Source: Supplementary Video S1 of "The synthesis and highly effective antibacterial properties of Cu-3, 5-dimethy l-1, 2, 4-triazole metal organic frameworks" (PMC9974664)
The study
The authors make metal-organic frameworks (MOFs) from different metals, copper salts and organic ligands, test them against bacteria with zone-of-inhibition assays, and ask how the material and the bacteria interact. Cu-MOF here is made from 3,5-dimethyl-1,2,4-triazole and tetrakis(acetonitrile)copper(I) tetrafluoroborate.

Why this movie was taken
To watch live Escherichia coli together with Cu-MOF. About 3 mg of Cu-MOF was dispersed with ultrasound in 1.0 mL of bacterial suspension (1.5 × 10^7 CFU, OD 0.1), and a drop was viewed under an optical microscope, under what the authors call dark conditions. Single panel; no stain or fluorescent marker is mentioned, so colours are not reporters. Text labels, dashed ellipses, dashed arrows and a red arrow were added by the authors to point out E. coli and Cu-MOF; they are not part of the sample, and they change during the movie. Scale bar 20 µm. Frame interval and real duration are not stated, and no clock is printed.

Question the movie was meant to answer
How do E. coli cells move and behave near Cu-MOF particles compared with cells away from them?

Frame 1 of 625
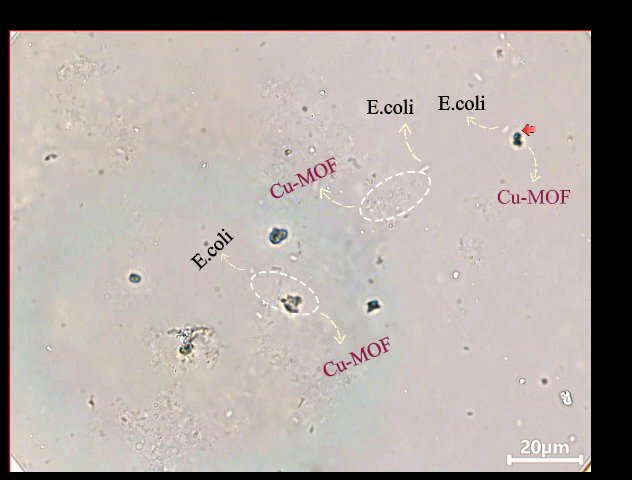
The system is a suspension of live *E. coli* sharing a drop with copper-bearing particles. *E. coli* are Gram-negative rods a few micrometres long. Motile strains swim by rotating flagella, with motors driven by the proton gradient across the inner membrane, and alternate straight runs with reorienting tumbles. Even a cell without working flagella jiggles and drifts by Brownian motion, so movement alone will not prove that a cell is alive or swimming.

Cu-MOF may act through contact with the envelope or through released copper. In other work, excess copper, especially Cu(I), destroys iron-sulphur clusters and damages membranes once it exceeds the capacity of efflux and oxidation systems such as CopA, CueO and Cus. The movie probes something narrower: whether cells near the material move differently from free cells.

Here the cells are dispersed, mostly as single pale rods seen without stain. Cu-MOF appears as compact dense particles and, by the authors' labels, as loose granular aggregates. One rod lies just beside a dense particle, at the red arrow, and another at the rim of a granular aggregate, while others lie in open fluid. The rods look intact, but a single frame cannot separate attachment from chance proximity, or show motility or viability.

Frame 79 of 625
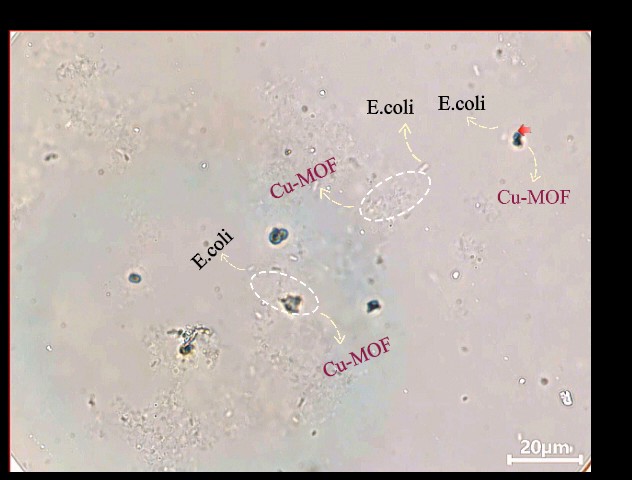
The *E. coli* are now separating into held and loose cells. The rod by the granular aggregate keeps its place and nearly its angle throughout, although a free cell this small should jostle and rotate. It is therefore probably stuck, to the aggregate or to the glass beneath it. The rod beside the dense particle slides about 2 µm around it without leaving, fading as if it tilts or moves through focus, so it looks loosely confined rather than firmly bound.

Other cells are plainly loose. The rod labelled near the central clump turns and wanders about 2 µm out and back, and the rod near the top swings to the opposite tilt and back with little net travel. A small dark body in open fluid shifts about 4 µm while another goes a different way, so uniform flow is an unlikely cause. The dense particles stay put, but they may rest on the glass and cannot report flow. Brownian motion would be enough, and no sustained swimming run can be followed. Immobility does not show copper damage: a living cell can be held by its surface, and no rod visibly bursts.

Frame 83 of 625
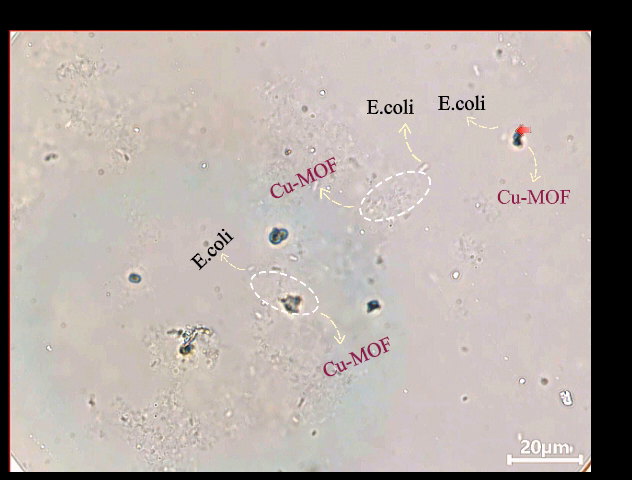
The *E. coli* show no change over these four frames, but this says nothing about whether they are held. The camera seems to have recorded a new image only about once in every five frames of the file, and the frames here repeat a single exposure. The rod by the granular aggregate, the faint rod beside the dense particle and the rod in open fluid near the top are therefore identical for trivial reasons, and even a fast swimmer would look still.

In other work, *E. coli* swim at roughly 10 to 25 µm per second depending on the medium (PMC4938119). Such a cell would cross one or more body lengths between successive real exposures if playback is near real time. Motility therefore has to be judged over longer intervals, and this one carries no information about Cu-MOF or copper injury.

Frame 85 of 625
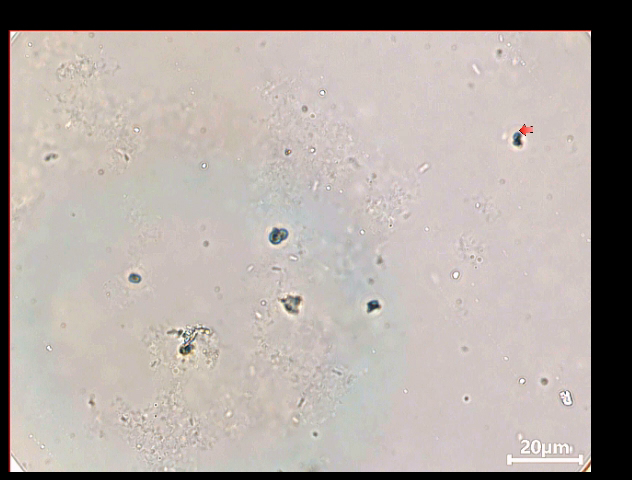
The *E. coli* did not visibly change over these two frames. The rod near the granular aggregate keeps its place and angle, the faint cell beside the dense particle remains next to it, and the rod in open fluid near the top is equally still. The authors' labels and ellipses have gone, which is not a change in the sample.

The unobstructed view does weaken one earlier reading: the rod described as sitting at the aggregate rim actually lies just outside the main cluster of granules, apparently with a gap of a few micrometres. Direct attachment to that material is therefore less likely, though thin or out-of-focus material could still bridge the gap. Adhesion to the glass, probably through fimbriae or other surface structures, would also explain a fixed position and angle. So this cell is weak evidence for capture by Cu-MOF, and its stillness does not reveal whether copper has impaired it.

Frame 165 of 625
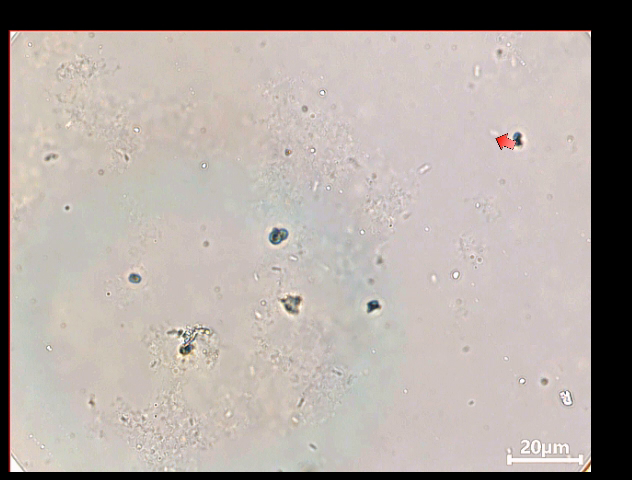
The *E. coli* cell beside the dense particle is leaving it. The gap widens in irregular steps, carrying the rod roughly 3 µm farther away, while it swings and fades in and out of focus. The earlier reading of loose confinement now looks wrong: this cell was near the particle but not durably bound.

The departure does not look like a swimming run, which would usually cover far more distance if playback is near real time. Brownian diffusion could account for it, since a dark speck in open fluid also wanders a micrometre or so. Slow swimming or weak local flow remains possible, and nothing here shows chemical repulsion by copper.

In open fluid, another rod comes into focus and turns from nearly horizontal to nearly upright while hardly travelling, as expected from rotational diffusion. The rod labelled near the central clump is also loose: it turns steeper and shifts nearly 3 µm toward the clump's side. The rod beside the granular aggregate keeps its place, so mobility differs between individual cells. Brief proximity to Cu-MOF has not visibly ruptured the departing cell, but its viability remains unknown.

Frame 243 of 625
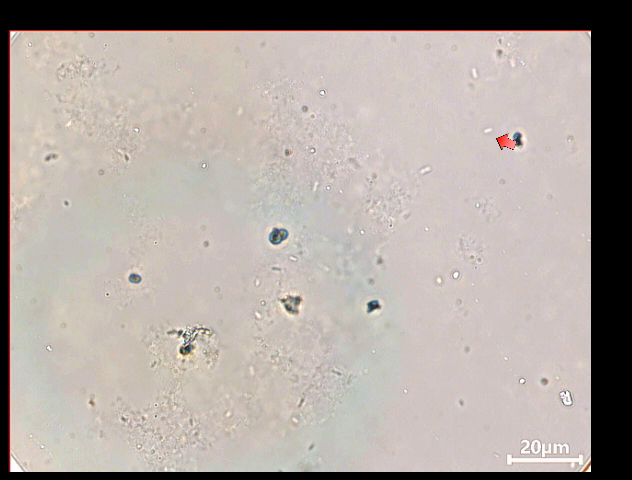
A second *E. coli*, the rod labelled near the central clump, now loses its freedom. Having wandered several micrometres, it stops travelling at about frame 205 and then only jitters within roughly half a micrometre around one point, swinging through modest angles. This looks like loose tethering, to faint granular material or to the glass. It sits about 7 µm from the dense clump, so contact with that clump is not what holds it.

The cell beside the dense particle keeps wandering: it swings back at least once, then ends about 2 µm farther out, still an intact rod. The open-fluid rod alternates between elongated and nearly round, probably turning end-on, while shifting about 1.5 µm in the opposite direction. A dark rod near the bottom makes an excursion of about 2 µm and returns. The differing directions fit Brownian motion better than uniform flow.

The rod near the granular aggregate rocks by several degrees within about a quarter micrometre, more than the granules beside it. In other work, adhering bacteria show confined Brownian motion on reversible tethers (PMC5491521), which fits a flexible attachment here. Viability remains untested.

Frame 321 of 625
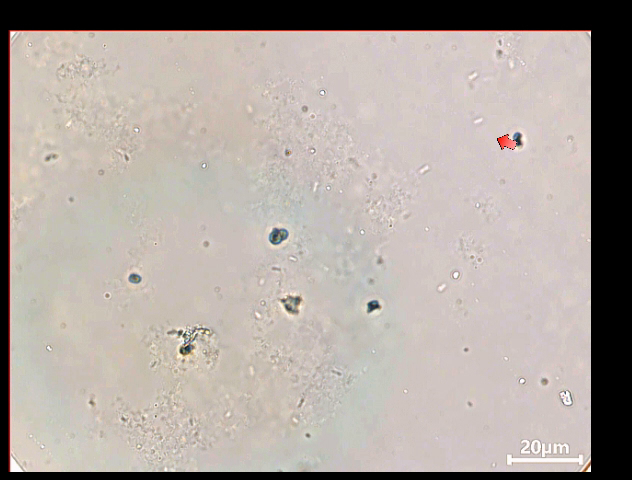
The *E. coli* that left the dense particle continues its irregular outward path. It rotates with little outward progress at first, then shifts between two sampled moments and hovers again, ending roughly 3 µm farther away, still an intact rod. Its long axis swings back and forth instead of staying aligned with its path, which argues against a flagellum-driven run.

Elsewhere, the open-fluid rod shortens to nearly round, lengthens again and tilts both ways while drifting about 2 µm in roughly the opposite direction. The dark rod near the bottom now looks round, probably end-on, and specks also move by up to a couple of micrometres. This supports shared thermal motion over uniform flow.

The departing cell's net outward trend has persisted and now exceeds what its own short-step jiggling would usually produce, so a weak drift may be added to diffusion. A local current or slow self-propulsion could supply it, and repulsion by copper is not shown. The rod near the granular aggregate and the one near the central clump remain held, again probably by adhesion. Lack of swimming does not establish copper injury.

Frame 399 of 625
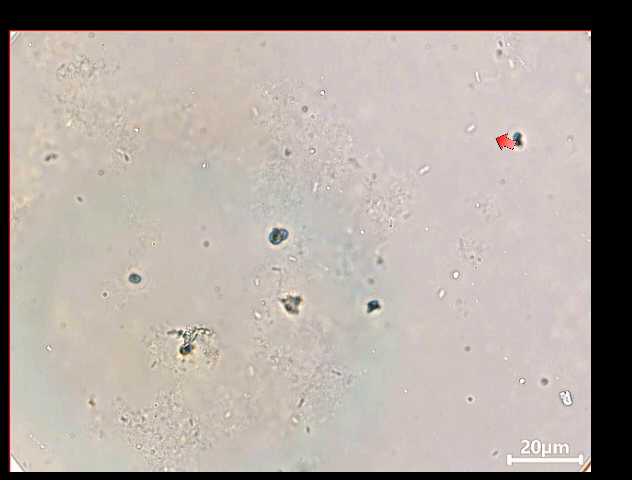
The *E. coli* that left the dense particle is still turning and stepping irregularly, and its outward trend has weakened. The cell shifts about 3 µm early on, mostly sideways relative to the particle and only about 1 µm farther out, then hovers. While hovering it shortens to a pale, nearly round profile before lengthening again, probably by turning end-on. Steady repulsion by copper would predict continued outward movement, so this path counts against it, though it does not exclude a weak drift on top of diffusion.

The open-fluid rod passes through the same near-round view, lengthens at a reversed tilt, then swings back, moving only about 1.5 µm. Near the top, a rod turns to nearly upright with little travel, and the dark rod near the bottom lies lengthwise again, so its earlier roundness was orientation, not loss of rod shape.

The rod near the granular aggregate remains held, and the rod near the central clump still only jitters around its spot. The cell that began beside Cu-MOF turns and steps much like those farther away, without a clear swimming run or visible lysis; slower copper toxicity remains untested.

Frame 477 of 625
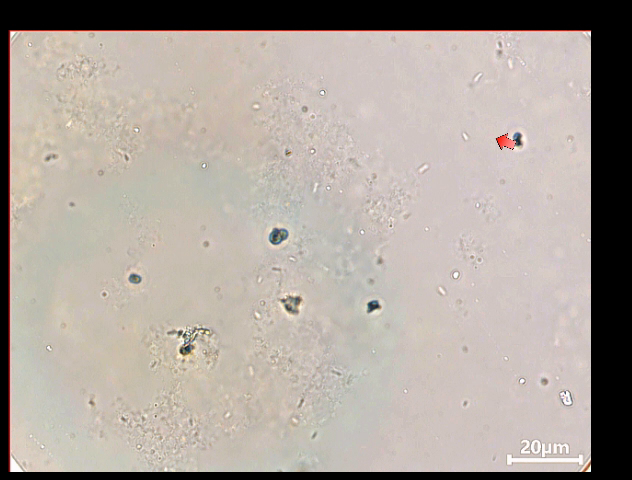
The *E. coli* that left the dense particle is still wandering as an intact rod, with rotation its most obvious movement. It turns steadily through upright to the opposite tilt, briefly looks short, probably from partial end-on tilting, then lengthens again. Its centre shifts about 2–3 µm, mostly sideways relative to the particle and only about 1 µm outward, so there is still no sign of steady repulsion.

Meanwhile a loose granular cluster, which cannot swim, comes into focus at the edge of the view beyond the particle and drifts about 3 µm in much the same direction. A weak local current, perhaps with settling, could therefore be carrying both. If playback is near real time, this interval is a few seconds, and a passive rod this size would be expected to turn by roughly a radian and diffuse a micrometre or two. The cell's motion needs no flagellar thrust, though it does not exclude weak motor activity.

Farther away, the open-fluid rod reverses tilt with little net travel, and the rod near the top pivots almost in place. The rods near the granular aggregate and central clump remain held. Nearness to Cu-MOF alone thus still does not predict mobility.

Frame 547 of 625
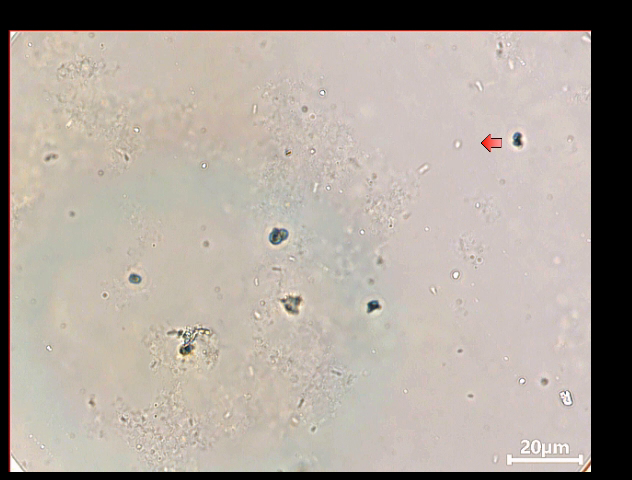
The *E. coli* that began beside the dense particle is still turning passively through the fluid. It swings through upright to the opposite tilt, swings back, then ends as a small, nearly round profile, probably end-on. It ends about 2 µm farther out and 2 µm sideways, with much of the sideways shift coming late. The net outward trend has resumed. The loose granular cluster beyond the particle keeps drifting the same way by a micrometre or two, so weak local flow on top of diffusion is the simplest reading.

The open-fluid rod dims, lies flat, then tilts steeply, drifting about 2 µm in the same direction, although a dark body elsewhere travels the other way. Because a cell and a granule cluster that did not start beside the particle move similarly, the outward step is poor evidence of copper repulsion.

The rod near the top also reverses tilt, turning through horizontal and shifting about 2 µm, so a tight tether now looks unlikely. It looks bent, perhaps as a naturally curved cell or an unseparated pair. The rods by the granular aggregate and central clump remain held. No followed cell visibly swims or lyses.

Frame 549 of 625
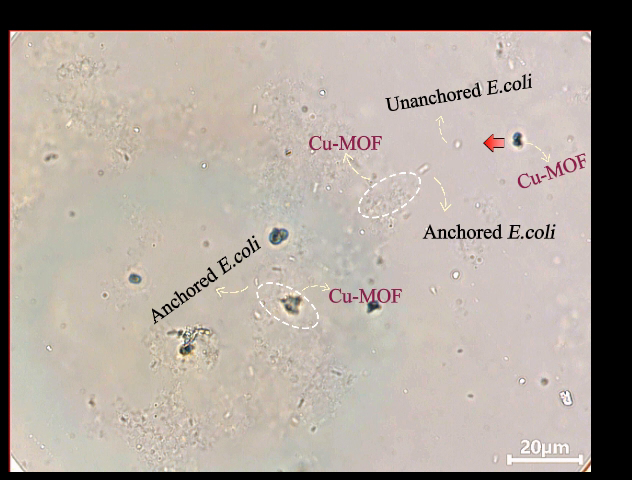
The *E. coli* did not change over these two frames, because they repeat the same camera exposure and only the authors' labels are new. Stillness here therefore separates nothing.

The labels call the wandering cell unanchored and the rod by the granular aggregate anchored, and the longer record supports that contrast. A second small rod near the central clump is also labelled anchored. Its history is more telling: it turned and wandered several micrometres early on, then from about frame 205 stayed within roughly half a micrometre of one spot while still jittering. So it became held during the recording, loosely rather than rigidly.

Neither held rod touches visibly dense material, the second lying about 7 µm from its clump, so thin unseen material or the glass could do the holding. The unanchored cell began beside material labelled Cu-MOF, so proximity alone did not hold it. Being anchored is not evidence of copper killing, and no followed cell visibly lyses.

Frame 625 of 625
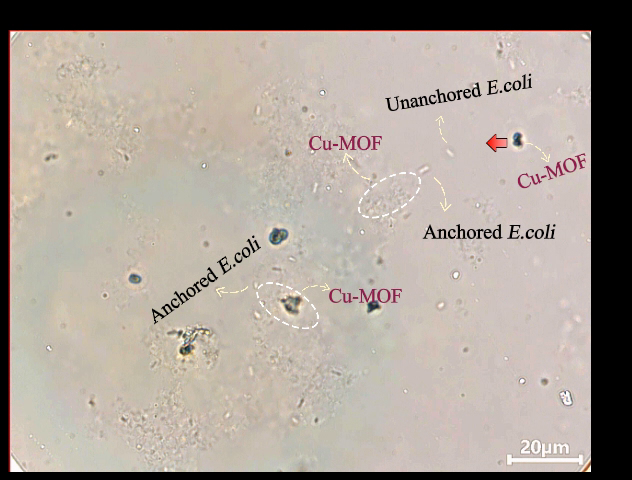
The *E. coli* that began beside the dense particle is still moving like a loose, passively turning rod. It first shifts 2–3 µm, mostly sideways and slightly back toward the particle, turning nearly flat. It then fades, perhaps by tilting or leaving focus, moves about 3 µm outward late in the interval, and ends as a clearly elongated rod at a new tilt. Its return to full length supports the earlier end-on reading over rounding by damage.

The open-fluid rod alternates between long and short views and travels 4–5 µm, farther than the first cell's net shift and in a different direction. A cell away from the labelled Cu-MOF is therefore at least as mobile over this stretch.

The first cell ends nearly 19 µm from the particle. Its net travel is about three times what its jiggling alone would be expected to give, so a slow drift has probably helped. The granular cluster beyond the particle still moves the same way, which favours local flow over copper repulsion without excluding it. The rods by the aggregate and central clump stay held, the latter within about a micrometre of its spot. What holds them, and whether copper harms any cell, remains untested.

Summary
*E. coli* in this drop are either free or held, one cell passes from free to held, and no rod makes a recognisable flagellar run. With no clock, times are given as frames; the camera image renews only about every five frames.

The best-followed free cell starts about 4 µm from a dense Cu-MOF particle (frame 1), stays close through frame 85, then moves off while turning and at times looking end-on. It is about 12 µm away at frame 321 and 19 µm at frame 625, still a complete rod. Its turning and short steps fit Brownian motion of a passive rod, but its net travel is about three times what that should give. A granular cluster drifting the same way from about frame 399 suggests weak local flow. Other free rods wander as diffusion predicts.

The rod beside the granular aggregate keeps its place, rocking within about 0.25 µm, so it is probably flexibly attached. The labelled rod near the central clump wanders until about frame 205, then stays within about a micrometre of one spot. No followed cell visibly lyses, and viability was not measured.

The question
Partly. Cells near Cu-MOF show no single behaviour. One near the granular aggregate is held (frames 1–625), one near the central clump becomes held (about frame 205), and one starting beside a dense particle moves off (frames 85–625). Away from labelled material, followed rods rotate and step much like that free cell (frames 85, 321, 477). The movie supports a contrast between held and free cells, and shows one cell becoming held, but no rule set by proximity. It does not show that Cu-MOF does the holding: the first held rod is separated from the main granules in frame 85, and the second lies about 7 µm from its clump. With few cells, no MOF-free control and no true frame rate, attraction, repulsion and killing remain untested.

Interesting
1. *No swimming, even far from particles.* The cells may be a non-motile strain, unflagellated after growth, or de-energised by dissolved copper throughout the drop. I am fairly sure of the lack of in-focus runs, but not of the cause. Timed tracking with and without Cu-MOF, with particle-free supernatant and with a copper chelator would separate these.

2. *A free cell becomes loosely held.* After about frame 205 the central rod spreads only about 0.55 µm around its spot, against 1.6 µm before. This could be reversible tethering to thin MOF material or to glass. Confidence is high for the change and low for the cause, since a dark body in clear fluid is similarly confined. Several rods within granular patches are stiller still. Focal stacks, passivated glass, inert particles and fimbriae mutants would test it.

3. *The escaping cell drifts in step with granules.* From frame 399 both move in much the same direction at similar speed, though other cells do not. Local flow is likeliest; weak propulsion or a chemical gradient are guesses. Tracer beads at several depths would decide.

